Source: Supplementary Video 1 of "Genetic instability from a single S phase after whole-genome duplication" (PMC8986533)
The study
The authors make human cells tetraploid (twice the normal DNA content) by blocking mitosis or cytokinesis or by causing endoreplication, and compare them with diploid cells during the first interphase that follows, looking at DNA damage and DNA replication.

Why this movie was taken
It is the diploid half of a pair; Video 2 shows tetraploid cells. The published caption is the same for both, but the supplementary legend and file order give this one as diploid. The cells are living RPE-1 (human, hTERT-immortalised, normally diploid) expressing RFP-H2B to show DNA (displayed in blue) and GFP-53BP1, a double-strand break repair factor that forms foci at damage (displayed in red). Displayed colours are not the real fluorophore colours. Single panel, spinning disc microscope, 40x objective; images are given as maximum projections of stacks taken every 0.5 µm. One frame every 15 min, 37 frames; no clock is printed. Scale bar 5 µm.

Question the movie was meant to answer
Do 53BP1 foci form in the nucleus of a diploid cell over the time filmed, and if so when and how many?

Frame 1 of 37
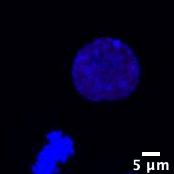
The system is the nucleus of RPE-1 cells, where RFP-H2B is built into nucleosomes and reports how much DNA there is and how compact it is, while GFP-53BP1 reports double-strand break signalling. In other work, 53BP1 is mostly diffuse in the nucleoplasm of undamaged cells; after a break, ATM signalling and histone ubiquitination around the site let it bind the flanking chromatin and build up as a focus. The experiment asks whether a diploid cell gets through interphase, including replication if it reaches S phase, without accumulating such foci, as the baseline for tetraploid cells.

One cell is now in interphase: its chromatin is decondensed and fills a smooth, round nucleus about 19 µm across, with weak, diffuse 53BP1 and no distinct focus. A denser H2B patch at its edge is probably heterochromatin, perhaps the inactive X. H2B alone does not tell us whether this cell is in G1, S or G2.

Its neighbour is in mitosis, with chromosomes packed into a dense, ragged-edged bar, probably a prometaphase or metaphase plate viewed side-on and partly outside the field. It shows no 53BP1 focus, but that says little about damage, because mitotic kinases are known to keep 53BP1 off broken chromatin until the cell exits mitosis.

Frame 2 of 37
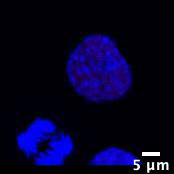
The mitotic neighbour has probably entered anaphase. Its single chromosome bar has become two dense masses on either side of the old plate axis, with ragged inner edges that fit chromosome arms trailing behind kinetochores pulled poleward. A ring-shaped plate tipped toward the viewer is a less likely alternative. From other work, once all kinetochores are attached, APC/C-Cdc20 triggers securin and cyclin B destruction, and separase then cuts the cohesin holding sisters together. Faint H2B still links the masses at one end; this early it is probably trailing arms, and a true bridge cannot be called.

The interphase nucleus still has diffuse, slightly grainy 53BP1 and no focus, so it shows no visible break signalling. It has gone from round to ovoid with one flattened side, probably through cytoskeletal forces or nuclear rotation. The nucleus now partly visible beside the dividing cell probably came in with a shift of the field, and it too lacks a focus.

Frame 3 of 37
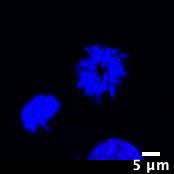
The central cell has entered mitosis within one 15-minute interval, so its nucleus was in late G2 or prophase, not G1 or S, and the clumpier chromatin of frame 2 was probably early condensation. Its chromosomes now form a prometaphase ring with arms pointing outward, probably around a spindle seen nearly end-on. From other work, cyclin B-Cdk1 drives condensin loading and envelope breakdown, microtubules fill the centre, and chromokinesins help push arms outward. The diffuse nuclear 53BP1 has gone, as expected if breakdown releases it into the cytoplasm. No focus had appeared beforehand, but mitosis now masks any new break response.

The mitotic neighbour shows one compact chromatin mass about 12 µm long, with a smoother outline and a few short trailing arms. After the split seen in frame 2, this is most simply one of its two anaphase sets, now in late anaphase or telophase, with the sister set carried beyond the edge of the field. The partly visible interphase nucleus still lacks a focus.

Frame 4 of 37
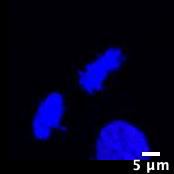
The central cell has gathered its chromosomes from an open ring into a dense bar about 14 µm long and 5 to 6 µm wide, which fits a metaphase or late prometaphase plate seen side-on. Since the ring was seen nearly end-on, the spindle has probably also swung toward the plane of the dish, pulled by cortical dynein on astral microtubules. In other work, kinetochore motors and microtubule turnover bring chromosomes to the equator, and the checkpoint holds back anaphase until all are attached. The plate's edges are still ragged, and no sister sets have separated.

The neighbour's compact mass is nearly as long as this plate but has a much smoother outline, with one thin strand projecting from its side, perhaps a trailing chromosome arm. That fits a telophase set half an hour after anaphase better than a plate. Its H2B is too intense to show whether the chromatin inside has begun to loosen.

The interphase nucleus, now more in view, has dark patches that are probably nucleoli and no 53BP1 focus.

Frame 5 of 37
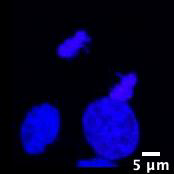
The central cell has split its genome: the plate has become two parallel chromatin masses, each about 9 to 10 µm long and some 18 µm apart, on either side of its former position. That spacing fits late anaphase or telophase, with poleward pulling followed by spindle elongation. From other work, separase cuts cohesin once the checkpoint is satisfied. Faint projections face inward from the same end of each mass, probably trailing arms of sister chromatids; no bridge or lagging chromosome is visible.

53BP1 now coats both daughter masses evenly, more brightly than it filled the mother's nucleus, after being negligible on the plate. In other work PP4 dephosphorylates 53BP1 in anaphase and telophase so that it can bind damaged chromatin again in G1 (PMC6751209), so this is probably its early return to chromatin. It forms no focus.

The neighbour's mass has become a larger, smooth ovoid, as expected of a decondensing early G1 nucleus, and part of a second dense mass shows at the field edge, probably its sister. Neither carries detectable 53BP1, although the central cell's daughters already do, so this neighbour probably does not express the reporter and its lack of foci says nothing about damage. The older interphase nucleus, now overlapped by one daughter, has weak 53BP1 and no focus.

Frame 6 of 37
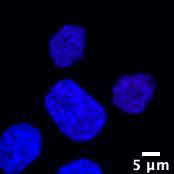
The divided cell has left mitosis and its two daughters are now in early G1. Within 15 minutes each dense chromatin bar has become a roughly 10 to 13 µm nucleus with weaker, finely textured H2B, as expected when chromatin decondenses and swells. From other work, phosphatases reverse Cdk1 phosphorylation, the envelope reseals around each set, and nuclear import drives expansion. The nuclei now lie about 23 µm apart, probably as the daughters spread. No bridge or micronucleus is visible, so segregation looks clean at this resolution.

53BP1 is spread through both daughter nuclei, which fits its re-import and supports the return suggested in frame 5. It forms no distinct focus, although breaks hidden by mitosis could now begin to recruit it. This is the start of the interphase the experiment needs.

The older interphase nucleus has moved clear of the daughter overlapping it and become more elongated, probably through cell migration or spreading; it lacks a focus. Two other decondensed nuclei at the field edge have no 53BP1 signal at all. They are probably the sister pair from the neighbour's division, which confirms its anaphase, and they cannot report damage because they seem to lack the reporter.

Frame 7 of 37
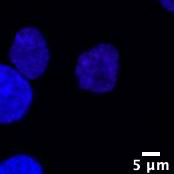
Both daughter nuclei are still expanding in early G1. In 15 minutes the rounder one has grown from about 11-12 µm to 12 by 14 µm and the other has lengthened to about 10 by 15 µm, with dimmer H2B. This fits chromatin decondensing further as imported proteins and added membrane enlarge the nucleus, although flattening as the cells respread would also widen the projection. The rounder daughter now has H2B-poor patches, probably nucleoli re-forming as RNA polymerase I transcription restarts.

53BP1 remains diffuse in both daughters and forms no distinct focus. They therefore show no visible sign of breaks inherited through mitosis, though it is too early to judge replication damage.

The daughters are about 19 µm apart, slightly closer than before, so their separation has not continued. The older interphase nucleus, if correctly followed through the field shift, now abuts the longer daughter, suggesting cell movement; its visible part lacks a focus.

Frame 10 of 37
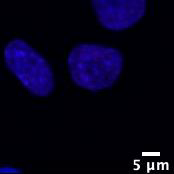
Both daughters are settling into G1, with their fast post-mitotic nuclear expansion largely over. The rounder nucleus reached roughly 14 µm across in the first 15 minutes and then changed mainly in outline, to about 15 by 13 µm. Its sister grew less in area but stretched to about 17 by 9 µm, most clearly once the older nucleus pressed against it had moved off. Release of that contact may have helped, but cell spreading and actin or microtubule forces on the nucleus are equally plausible.

A dense H2B patch persists near one end of the longer nucleus, probably heterochromatin that stays compact, and small H2B-poor gaps in both nuclei fit forming nucleoli.

53BP1 remains weak and diffuse, with no distinct focus in either daughter about 75 minutes after the sister genomes were first seen well apart. Breaks carried through mitosis should by now have been able to recruit it, so none are evident. In other work, RPE-1 cells usually spend several hours in G1, so replication damage is probably still untested.

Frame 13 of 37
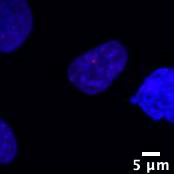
The rounder daughter has probably begun a local 53BP1 response in early G1. A weak accumulation appeared about 90 minutes after the sister genomes separated, sank into the background grain within 15 minutes, and is now a single small focus beside an H2B-poor area. The nucleus turned by roughly 20 to 25 degrees between the two appearances and the focus lies where that turn would carry the first one, so both probably mark one site with fluctuating strength. In other cells, 53BP1 bodies form in G1 where under-replicated DNA was carried through mitosis (PMC5751214), so this may be inherited damage, but a spontaneous break would look the same. Replication damage from this cycle is unlikely so soon after division. The frame 10 view that no inherited lesion was evident is therefore less secure.

This nucleus has also elongated to roughly 18 by 12 µm, probably as cytoskeletal forces polarise the migrating cell. Its sister is moving out of the field without a clear focus. A neighbour that briefly showed at the field edge had a compact 53BP1 spot at the edge of its nucleus in frame 12, possibly a focus, but one frame cannot confirm it. Another arriving neighbour has intense, ragged H2B with a small protrusion and keeps nuclear 53BP1, which the central cell lost in mitosis, so it is more likely an abnormal interphase nucleus than prometaphase.

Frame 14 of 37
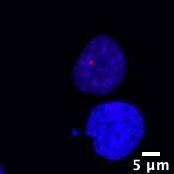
The rounder daughter is sustaining its 53BP1 response: the single focus is still there 15 minutes later beside an H2B-poor, probably nucleolar, region, and now holds about twice as much 53BP1. The whole nucleus has turned by about 30 degrees and the focus turned with it, which supports one real lesion on chromatin over flicker, with 53BP1 probably still loading onto modified nucleosomes around it. Whether the lesion was inherited or arose spontaneously is unresolved. No second distinct focus has formed, so damage signalling stays limited to one site about two hours after the genomes separated.

This nucleus has become less elongated, at about 17 by 14 µm, and its projected area is some 8% larger, so early G1 growth or flattening continues.

The intensely H2B-labelled neighbour, if correctly followed, now shows a smooth, textured outline with a notch and a separate small H2B body nearby, as in an interphase nucleus with a micronucleus or bleb, although early apoptosis remains possible. Its nuclear 53BP1 shows a faint broad patch but no compact focus.

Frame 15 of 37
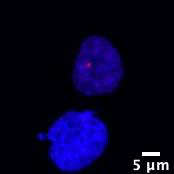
The rounder daughter is holding its single 53BP1 focus, now in its third consecutive frame and slightly brighter. The nucleus has turned by another 15 degrees in the same direction, carrying the focus round, as expected for protein bound to one chromatin site rather than drifting. Persistence for at least 30 minutes makes a stable lesion or G1 53BP1 body more likely than flicker, but its origin remains open. About 2.5 hours after the genomes separated, no second distinct focus has appeared, and nuclear size has hardly changed in this interval, giving no sign of cell-cycle progression.

The neighbour has moved roughly 10 µm, and its small H2B body has travelled with it, now close to a small nuclear protrusion. This supports a micronucleus or bleb belonging to that cell, perhaps left by a segregation error before the movie. Its main nucleus has neither condensed further nor fragmented, so apoptosis looks less likely, and its strong H2B may partly reflect higher reporter expression. 53BP1 is about twofold enriched in a broad patch several micrometres across at one corner of this nucleus; this is more diffuse than the daughter's focus and may be a damaged domain or simply thicker or folded chromatin.

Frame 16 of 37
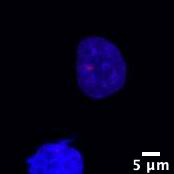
The rounder daughter, now about 2 h 45 min past the separation of its genomes, still marks one chromatin site with 53BP1. The nucleus has turned by a further 15 to 20 degrees in the same direction, and the focus has kept its place inside it, supporting a single persistent lesion or G1 body, now followed for 45 minutes. It is dimmer at its peak and more spread out than in frame 15, but holds only about a tenth less 53BP1 overall. Partial release during repair is possible, but movement of the domain or focus blur would explain it as well, and no second distinct focus has formed. The nucleus is slightly larger in projection, with one side flatter, probably under cytoskeletal load.

The neighbour has moved roughly 10 µm away, and a corner of its nucleus has drawn out into a tapered H2B extension on the trailing side. A chromatin-filled bleb pulled during migration would look like this, as would a tether to something unseen. The broad 53BP1 patch now lies at the base of this extension, so strained or damaged chromatin there is possible, though overlap of folded chromatin is not excluded. Its small H2B body is no longer visible where expected, perhaps hidden against the nucleus, so the micronucleus reading is less secure.

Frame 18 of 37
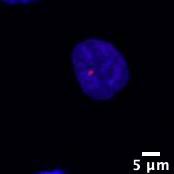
The rounder daughter still marks one chromatin site with 53BP1 about 3 h 15 min after its genomes separated, now 75 minutes into the persistent focus. The focus stayed spread and dim for one more frame, then became a compact, brighter spot roughly 1.5 µm across at the same place in the nucleus. The spreading in frame 16 was therefore probably movement or reshaping of the domain, or focus blur, rather than the start of its release. A long-lived single focus fits a G1 53BP1 body, which in other cells lasts until early to mid S phase (PMC5751214), but a slowly repaired break remains possible. No second distinct focus appears.

The nucleus has turned steadily one way, by some 80 degrees since the focus settled in frame 13, and its projected area has risen by about a fifth over the same time, from roughly 185 to 220 µm². That fits G1 nuclear growth, although flattening as the cell spreads would also enlarge the projection; it is not evidence of replication.

The neighbour keeps migrating away. Its H2B extension first became narrower and more sharply drawn out, with 53BP1 still enriched at its base, favouring chromatin pulled from the nucleus, but almost all of that nucleus has now left view.

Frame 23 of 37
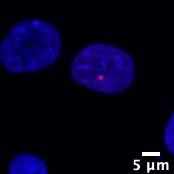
The rounder daughter is keeping its 53BP1 response at a single chromatin site, now about 4.5 hours after its genomes separated and 2.5 hours into the persistent focus. The nucleus turned a further 70 degrees or so the way it had been turning, more than half of that in the first 15 minutes, and in the last interval swung back by about 25 to 30 degrees. The focus travelled with it both ways. That is what a protein bound to one site would do, and dynein or actin forces probably drove the turns.

The focus gained brightness in the first 15 minutes and then stayed compact and bright, so the lesion shows no sign of resolving. This fits a G1 53BP1 body somewhat better than a quickly repaired break, but its origin remains open. Faint 53BP1 grains near a nucleolar gap are too weak to count as a second focus. Growth in projected area has paused, at about 18 by 14 µm, so S-phase entry has no support here, although it cannot be excluded without a replication marker.

A neighbouring interphase cell has migrated closer. Its 53BP1 is less than half as strong as in the sister when last seen, so it is probably a different cell. A dense H2B spot at its nuclear edge also carries a weak 53BP1 spot, possibly a small focus or just compact chromatin.

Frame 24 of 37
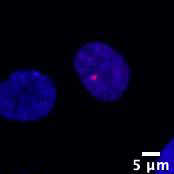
The rounder daughter still holds 53BP1 at one chromatin site, about 4 h 45 min after its genomes separated and 2 h 45 min after the persistent focus appeared. The nucleus kept swinging back, by another 35 degrees or so, and is now close to its orientation of an hour and a half ago. The focus swung with it, as expected for protein anchored to a chromatin site. Torque that reverses within minutes fits competing pulls on the nucleus, perhaps dynein on microtubules from different sides or changing actin load, rather than a steady one-way drive. The focus is slightly elongated but no dimmer, so the lesion shows no clear sign of resolving. The faint 53BP1 grains of frame 23 have not grown into a second focus, and at about 18 by 13 µm the nucleus gives no sign of further growth.

The neighbouring interphase nucleus keeps a dense H2B spot at its edge, probably heterochromatin, with a weak 53BP1 spot at the same place that could be a small focus. It lies roughly 13 µm from its earlier place, but another neighbour shifted the same way, so part of this is probably field recentring rather than its own migration.

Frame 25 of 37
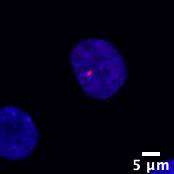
The rounder daughter is still signalling from one chromatin site, now 5 hours after its genomes separated and 3 hours into the persistent focus. The focus is rounder than in the last frame but about as bright and in nearly the same place within the nucleus, so the lesion shows no sign of resolving. The nucleus turned back by only about 10 degrees more, which suggests that the forces rotating it vary in strength as well as in direction. At about 18 by 15 µm it is perhaps slightly broader, but this is within its variation over the last two hours and gives no support for S-phase entry. Faint 53BP1 graininess has not built into a second focus.

The gap to the neighbouring interphase nucleus has widened by roughly 10 µm. The other neighbour shifted in a similar direction relative to this cell, so the daughter has probably migrated away from both, with the view following it, although the neighbours may also have moved. The visible part of the nearer neighbour keeps its dense H2B spots, and one still carries the weak 53BP1 spot, which has now lasted half an hour and may be a small focus on compact chromatin.

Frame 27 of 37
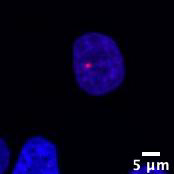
The rounder daughter keeps 53BP1 at its single chromatin site, now 5.5 hours after its genomes separated and 3.5 hours into the persistent focus. The focus looked slightly more irregular for one frame, then became compact again at similar brightness, so the lesion shows no lasting sign of resolving. The nucleus turned back by about 25 degrees in the first 15 minutes, bringing the whole return swing since frame 22 to nearly 100 degrees, and then reversed slightly. The focus swung with it, so the nucleus rocks to and fro with 53BP1 anchored to its chromatin. No second distinct focus has formed. At about 18 by 15 µm the nucleus has not grown in this interval, so S-phase entry remains unsupported but not excluded.

The nearer neighbour, whose weak 53BP1 spot was still visible in frame 26, has moved almost out of view, while another cell with much stronger H2B has come past it toward the daughter. These opposite movements cannot be field recentring alone, so cells are migrating. The newcomer's tapered nucleus, probably shaped by cytoskeletal forces, has weak 53BP1 and no clear focus in its visible part.

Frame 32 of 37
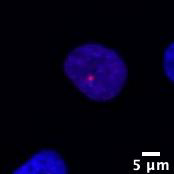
The rounder daughter still marks one chromatin site with 53BP1, 6 h 45 min after its genomes separated and 4 h 45 min into the persistent focus. The nucleus first rocked a little each way and then turned by roughly 30 to 35 degrees over the last 30 minutes, in the direction opposite to its long return swing. The net turn was about 40 degrees, and the focus swung round with it, which again fits anchoring to chromatin.

The focus stays compact, but in the last two frames it is dimmer than just before, by about a quarter and then less. Diffuse 53BP1 has risen only slightly. Some protein may be leaving the site, but a focus shift or brief fluctuation would look the same. In other cells G1 53BP1 bodies dissolve in early to mid S phase (PMC5751214), but this one has not dissolved. The nucleus has stayed at about 18 to 19 by 15 µm, which gives no support for S-phase entry, and no second distinct focus has appeared.

The visible parts of two neighbouring nuclei, one newly in view, show no clear focus.

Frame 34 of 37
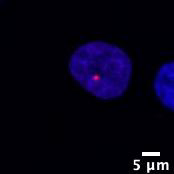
The rounder daughter is still holding 53BP1 at its one chromatin site, 7 h 15 min after its genomes separated and 5 h 15 min into the persistent focus. The dimming seen in frame 32 has reversed: the focus brightened first and is now compact and strong again, beside an H2B-poor, probably nucleolar, gap. Chromatin texture became clearer at the same time, so the earlier dimming was probably focus blur or a brief fluctuation rather than 53BP1 leaving the site. The lesion therefore shows no sign of resolving, and the body shows no sign of the dissolution expected in other cells at S-phase entry.

The nucleus has barely turned, as expected between bouts of rotation, and has not clearly grown. No second distinct focus has formed, but replication damage may still be untested.

One neighbour has come to within about 6 µm of this nucleus while another has left view, as cells keep migrating. The visible part of the nearer one shows no clear focus.

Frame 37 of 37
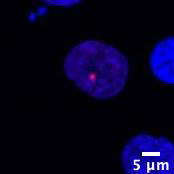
The rounder daughter ends the movie with 53BP1 still at one chromatin site, 8 hours after its genomes separated and 6 hours into the persistent focus. The focus kept its place beside the H2B-poor gap. In the last frame it is slightly softer, but a larger dimming reversed after frame 32, so it is not evidence of repair. Across its life the focus has gained 53BP1, roughly doubling over the first hour after frame 14 to 18's levels settled and the hours that followed, so the site is still recruiting or retaining the protein. The nucleus has a shallow indentation, probably under cytoskeletal load. Its area changed little in this interval but is about 30% larger than when the focus settled, mostly from early G1 growth or flattening.

This diploid daughter therefore formed one lasting focus, beginning in early G1, and no second. That fits a G1 53BP1 body better than replication damage, though its origin is unproven. Without a replication marker, the movie cannot show that S phase was tested.

One neighbour migrated roughly 20 µm past, while others arrived. One newcomer has two small H2B bodies beside its nucleus, probably micronuclei or apoptotic fragments, perhaps in the cell suspected earlier of having a micronucleus. No visible neighbouring nucleus shows a clear focus, but one newcomer has no detectable 53BP1 reporter and cannot inform on damage.

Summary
RFP-H2B reports chromatin compaction, and GFP-53BP1 gathers on chromatin flanking double-strand breaks. The central cell began in interphase, probably G2, with diffuse 53BP1 and no focus. It entered mitosis by 30 min, aligned its chromosomes by 45 min and separated its sister genomes by 1 h. 53BP1 left the chromatin during mitosis, when kinases are known to block its binding at breaks, and coated both telophase masses at 1 h. By 1 h 15 min both daughters had decondensing nuclei with diffuse 53BP1.

The daughter that could be followed expanded fastest until about 1 h 45 min, grew again between about 3 and 4 h 15 min (roughly 185 to 220 µm² in projection), then nearly levelled off, ending near 240 µm², below its mother's nearly 300. A faint 53BP1 accumulation appeared at 2.5 h and faded. One focus was present from 3 h and lasted to the end at 9 h, gaining 53BP1 over hours despite brief dips. The nucleus turned some 160 degrees one way between 3 h and 5 h 15 min, swung back nearly 100 degrees within an hour, then forward again, always carrying the focus, as expected if it is anchored to chromatin. Growth or flattening could enlarge the nucleus without replication. A neighbour divided alongside, but it and its daughters showed no 53BP1 signal at all, so they cannot report damage.

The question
The movie answers this partly. In the followed diploid daughter, a single distinct 53BP1 focus formed about 2 h after genome separation (frame 13, after a transient at frame 11) and persisted through frame 37; no second focus was convincing. The mother showed none before mitosis (frames 1 and 2), and neither daughter did in early G1 (frames 6 to 10). Focus number therefore stayed at one or none for 8 h after division. The sister left view, so this rests on one nucleus. G1 averages about 4 h in MCF10A cells, with similar dynamics reported in RPE cells (PMC5077699), so S phase could have begun, yet 53BP1 bodies usually dissolve in early to mid S phase (PMC5751214) and this one did not. With no S-phase marker, the movie cannot show that diploid replication was completed without damage. The tetraploid cell in Video 2 reaches about five or six simultaneous foci, but it is one cell, filmed for longer. Among neighbours, possible foci were a spot at a nuclear edge in frame 12 and a weak spot on dense chromatin in frames 23 to 26.

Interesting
1. The focus began in early G1, lasted 6 h and lay beside a probable nucleolus. It could be a 53BP1 body on under-replicated DNA inherited from the mother, perhaps near ribosomal or other late-replicating DNA. Moderate confidence for a G1 body, low for the locus. Such bodies often form symmetrically in sisters (PMC5751214), but this sister left view without one. Test: track both sisters with a PCNA reporter, induce mild replication stress in the mother, and combine 53BP1 imaging with nucleolar staining and DNA FISH.

2. The nucleus rocked to and fro, carrying its focus along. Competing dynein or actin forces may be turning it as the cell migrates. High confidence in the reversals, low in cause. Test: inhibit dynein or actomyosin, or disrupt LINC complexes, while tracking the focus.

3. One neighbour had a small H2B body and later a drawn-out nuclear extension with a broad 53BP1 patch at its base; two bodies beside a nucleus at the end may belong to the same cell. They could be micronuclei, blebs or apoptotic fragments, and pulled chromatin may be damaged. Low confidence. Test: wider-field tracking with lamin, cGAS and caspase markers.

